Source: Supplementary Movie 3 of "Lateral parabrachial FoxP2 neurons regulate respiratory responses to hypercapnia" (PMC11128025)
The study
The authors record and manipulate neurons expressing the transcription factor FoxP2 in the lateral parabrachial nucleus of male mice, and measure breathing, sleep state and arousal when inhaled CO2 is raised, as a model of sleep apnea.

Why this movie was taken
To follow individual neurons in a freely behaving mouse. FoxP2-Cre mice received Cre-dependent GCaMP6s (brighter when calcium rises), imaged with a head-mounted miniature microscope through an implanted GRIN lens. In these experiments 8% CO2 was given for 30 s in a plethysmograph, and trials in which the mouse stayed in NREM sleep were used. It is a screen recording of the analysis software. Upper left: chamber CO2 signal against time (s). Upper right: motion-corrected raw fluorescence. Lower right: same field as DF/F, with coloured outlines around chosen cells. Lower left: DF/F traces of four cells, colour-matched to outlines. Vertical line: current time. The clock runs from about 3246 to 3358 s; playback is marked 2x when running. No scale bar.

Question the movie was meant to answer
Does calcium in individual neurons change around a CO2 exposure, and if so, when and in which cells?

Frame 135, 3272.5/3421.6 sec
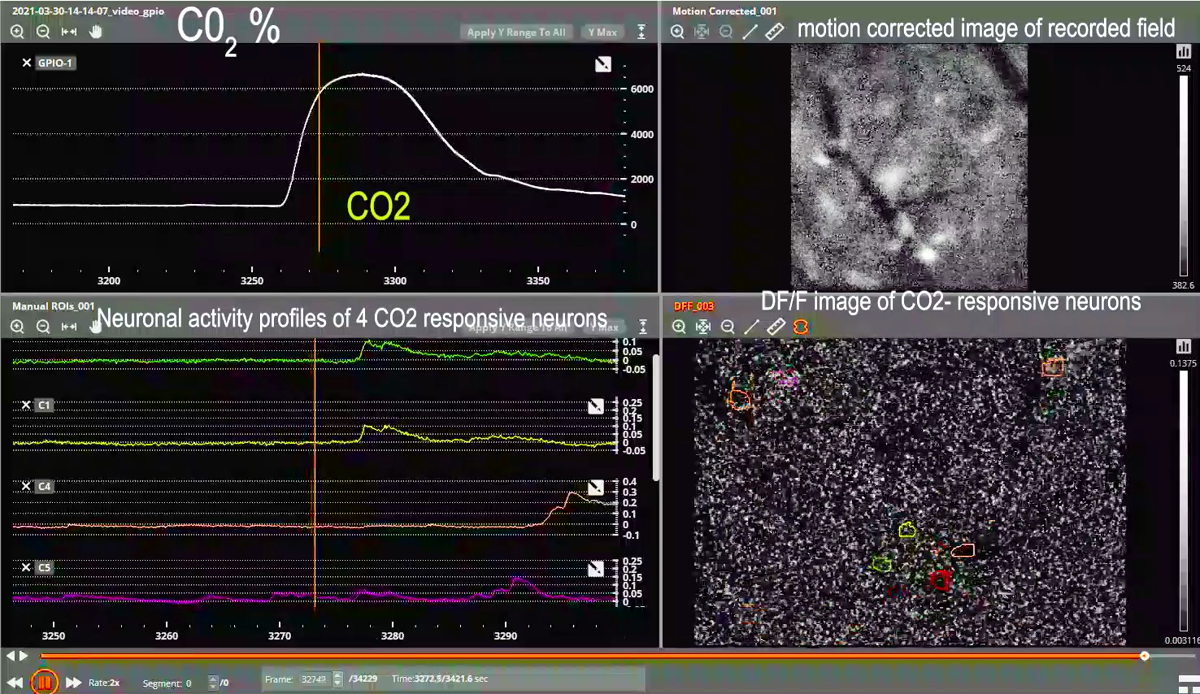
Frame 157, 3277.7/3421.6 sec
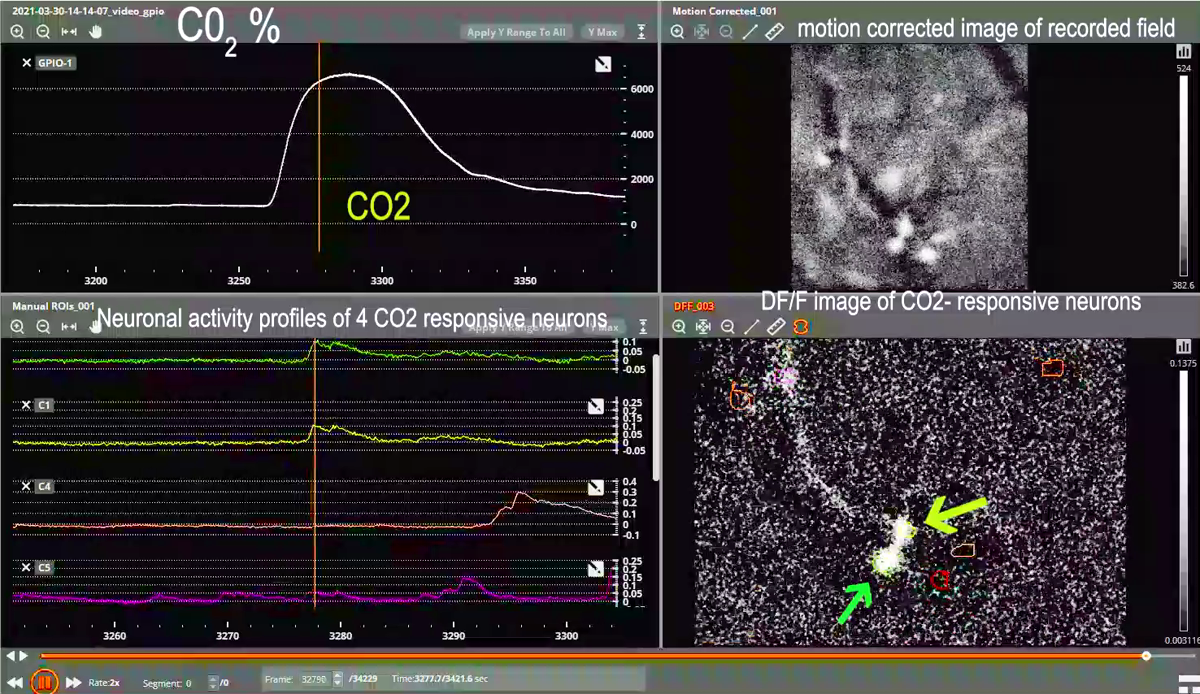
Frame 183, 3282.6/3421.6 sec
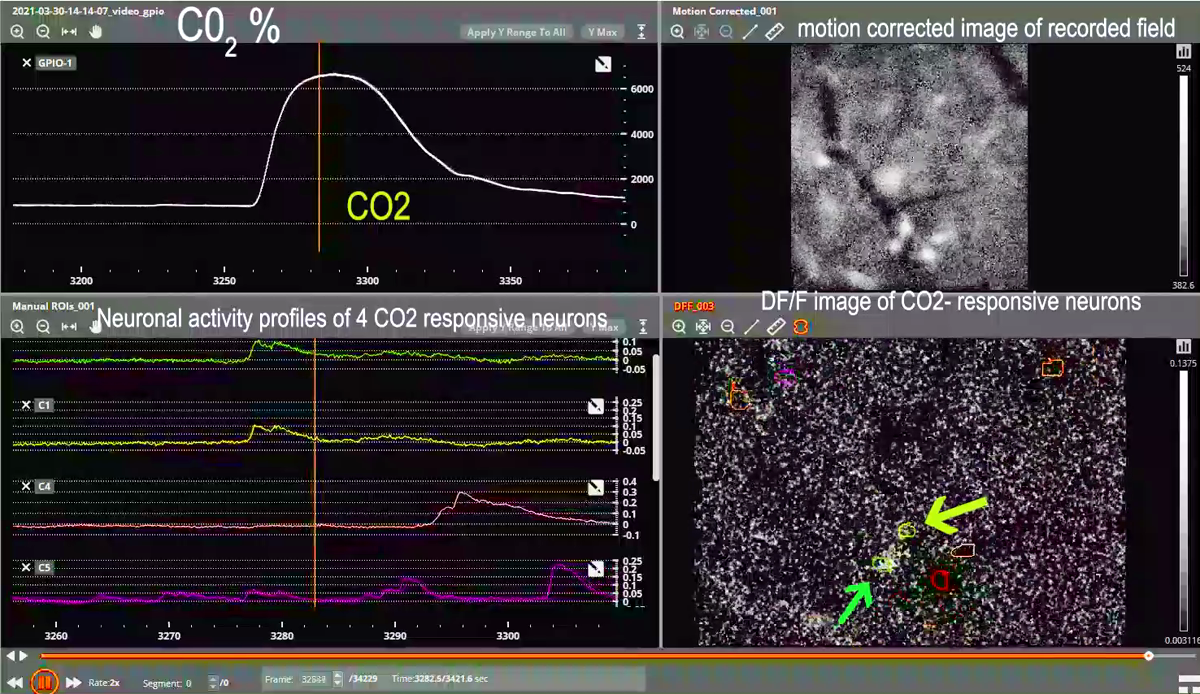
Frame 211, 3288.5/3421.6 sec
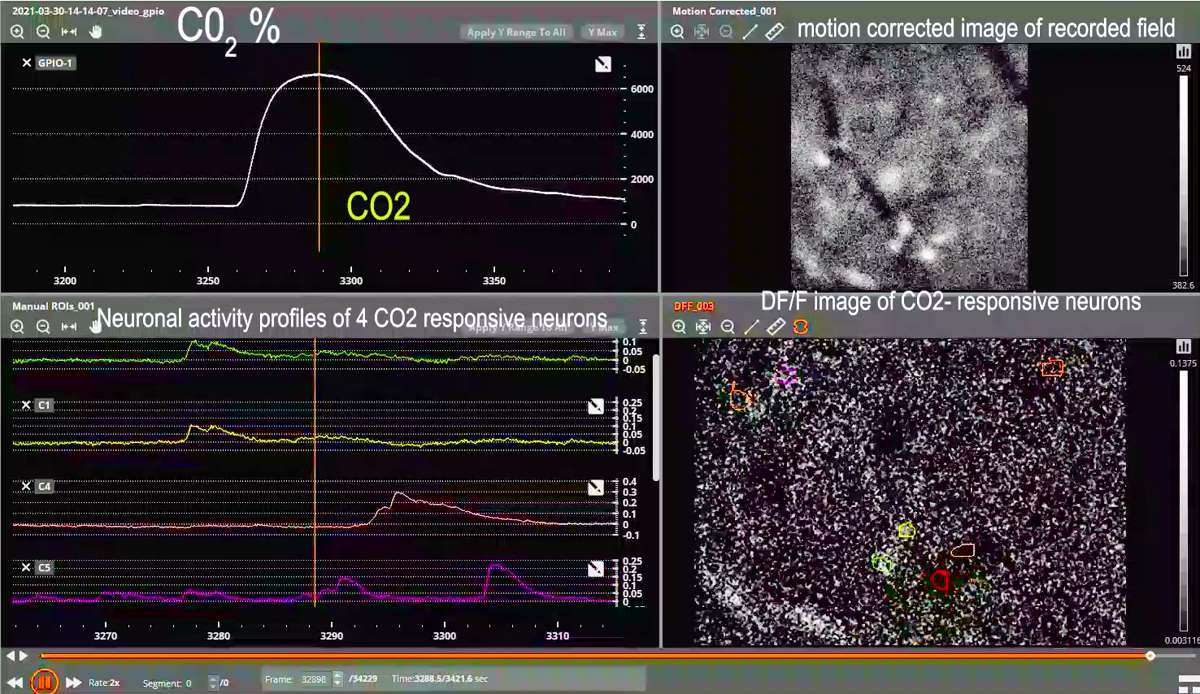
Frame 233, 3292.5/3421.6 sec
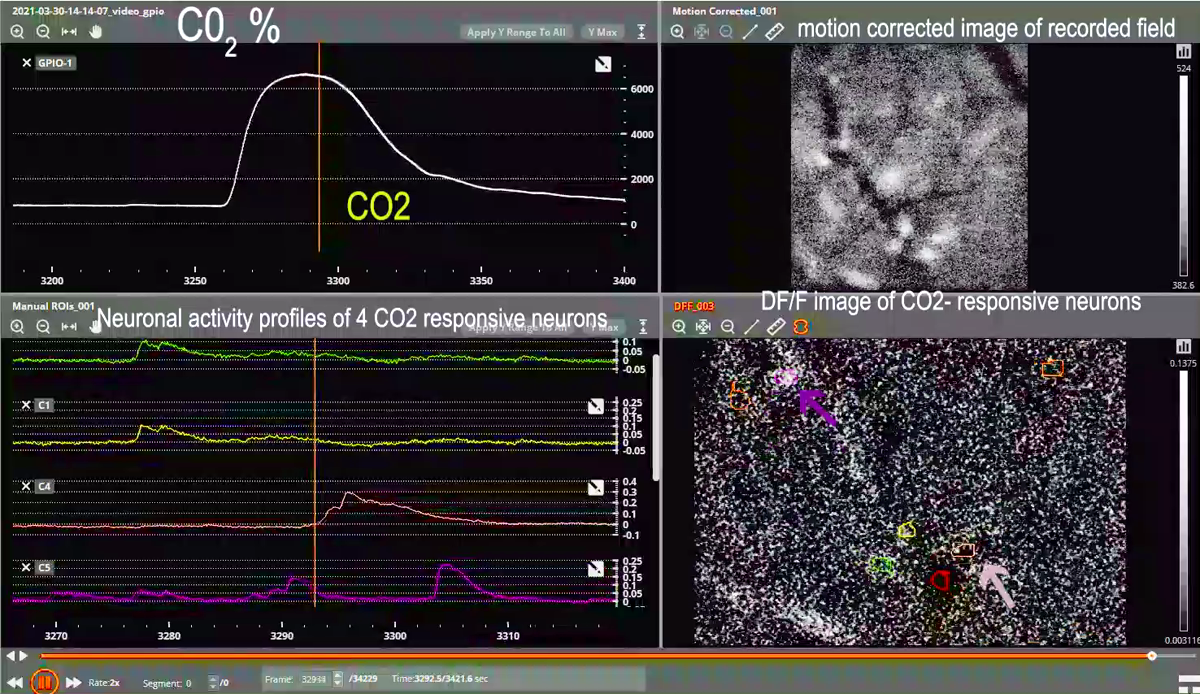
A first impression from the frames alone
Two of the four 'responsive neurons' are probably one neuron with visible dendrites. Seen: the two traces are nearly identical, including a shared decaying tail at 3220-3225 s before CO2, the jump at 3277 s, the second bump near 3280 s and later small bumps. A bright bridge joins the sites, and processes rise and fall with both bumps. C1's position dims slightly before its partner's. Inference: one soma plus a thick dendritic stem was outlined twice, which would change the count of responsive cells. Two overlapping or electrically coupled cells remain possible.

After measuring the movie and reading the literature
Two "responsive neurons" look like one branched neuron
In one recording, two of the four outlined brain cells light up during carbon dioxide as one continuous body, stem and branches, so they are probably one cell counted twice, although a second quiet cell lying at the stem cannot be ruled out.

What could not be tested comes first. Whether two outlines are one cell needs the whole session demixed, or a structural image; neither is available. The pair is absent from the two other movies, so this rests on 1 pair in 1 trial.

Within it, the first reader's observation holds. All 6 of 6 clear green events have a yellow partner within a second, against 0.8 expected by chance. Raw pixels agree: r is 0.98 in the burst, above the 0.87 maximum of 546 random sites, and stays at 0.98-0.99 after removing local surround and neighbours. Subtracting the pre-event image leaves the outline of a neuron: a round body at green, a thick stem at yellow, and three branches, one sweeping far up and left. Brightness falls along it without a second peak. Yellow fades slightly sooner than green (3.01 vs 3.64 s), as thinner compartments tend to, though this is one event.

The evidence against is real. Only 6 of 11 yellow events match in reverse. Two mismatches are explained by the double peak and threshold, but three small yellow-only bumps remain. At 3335 s the red neighbour rises, which suggests spill-over; 3249.6 s is unresolved; 3374.4 s lies beyond the images. At rest yellow is a separate blob, brighter than green. The two do not correlate in quiet periods, and the yellow/green size ratio varies from 0.25 to 0.86. A second, quiet cell at that spot therefore remains possible, as do two coupled cells. I put one neuron at about 70%. In the quiet-cell reading, yellow's main CO2 peak is still borrowed from green.

The paper shows this event in Fig. 3b, with the long process visible, and calls the sites two cells. Fig. 3f lists C02 and C03 among nine cells; by eye their peaks match before, during and after CO2, which would be a second agreeing trial if the labels mean the same sites. The 28-row heat map carries no cell labels, so a double entry cannot be confirmed. Outlines were drawn by hand and no duplicate check is described.

That one neuron can be split and overrepresented is known; only this instance is new. It would lower the count by one and remove one example of synchrony. A wider idea, that the dendrite also contaminates the magenta cell, failed: 1 of 10 events match, no better than chance. Nothing here bears on the photometry, ablation or optogenetic results.

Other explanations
1. A second, mostly quiet cell body at the yellow site whose ROI also collects the green cell's stem or light: about 17%. For: separate brighter resting blob, the 3 yellow-only bumps, variable size ratio. Against: those bumps are small (roughly 0.01-0.02 DF/F by eye) and one coincides with the red neighbour. Here too yellow's main CO2 peak belongs to green.
2. Two adjacent neurons firing together by shared input or electrical coupling, with the dendrites belonging to yellow: about 11%. For: the yellow blob is of roughly body size and triangular with branches at its corners; same yellow-only bumps. Against: no dip in brightness between the sites during the event; close cells in Movies 1-2 and SFig. 3 do not match like this. A search found no direct evidence of coupling in this nucleus, which is weak.
3. Scatter, motion or display artefact: about 2%. Against: thin branched shape, in both raw and DF/F panels; random and neighbouring sites do not follow. The 18 near-duplicate frame pairs cannot create it.

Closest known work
Nearest: PMC5871355 (opened, CNMF-E): single neurons split into several components need merging, and ROI analysis does not demix overlapping cells; same error class, other brain regions. PMC12121936 (opened): ROIs of one neuron left ungrouped are overrepresented and can confound results; two-photon axons and dendrites. PMC10187408 (opened by passages): preprint of the source, legend also says "Two cells". PMC9205633 and PMC5823956: search listings only, not opened. What is left as new is only the application to this one pair.

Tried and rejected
Dropped: that the long dendrite contaminates magenta C5. Only 1 of 10 C5 events matches green (2 of 12 at the looser threshold), no better than chance (p = 0.59, 0.49); the 3277 s coincidence is a single event. Dropped: using whole-movie correlation alone as proof. Dropped: dendrite-template correlation outside the events, inconsistent (-0.28 to 0.59). Dropped: the first raw ROI for C5 (off target) and the mid/far left dendrite ROIs (overlap C5 or a process lit at 3313 s). The salmon trace was poorly digitised at its peak and not relied on. Movie 1 C01-C03 as another duplicate: traces differ. Fig. 3g rows could not be assigned to cells.

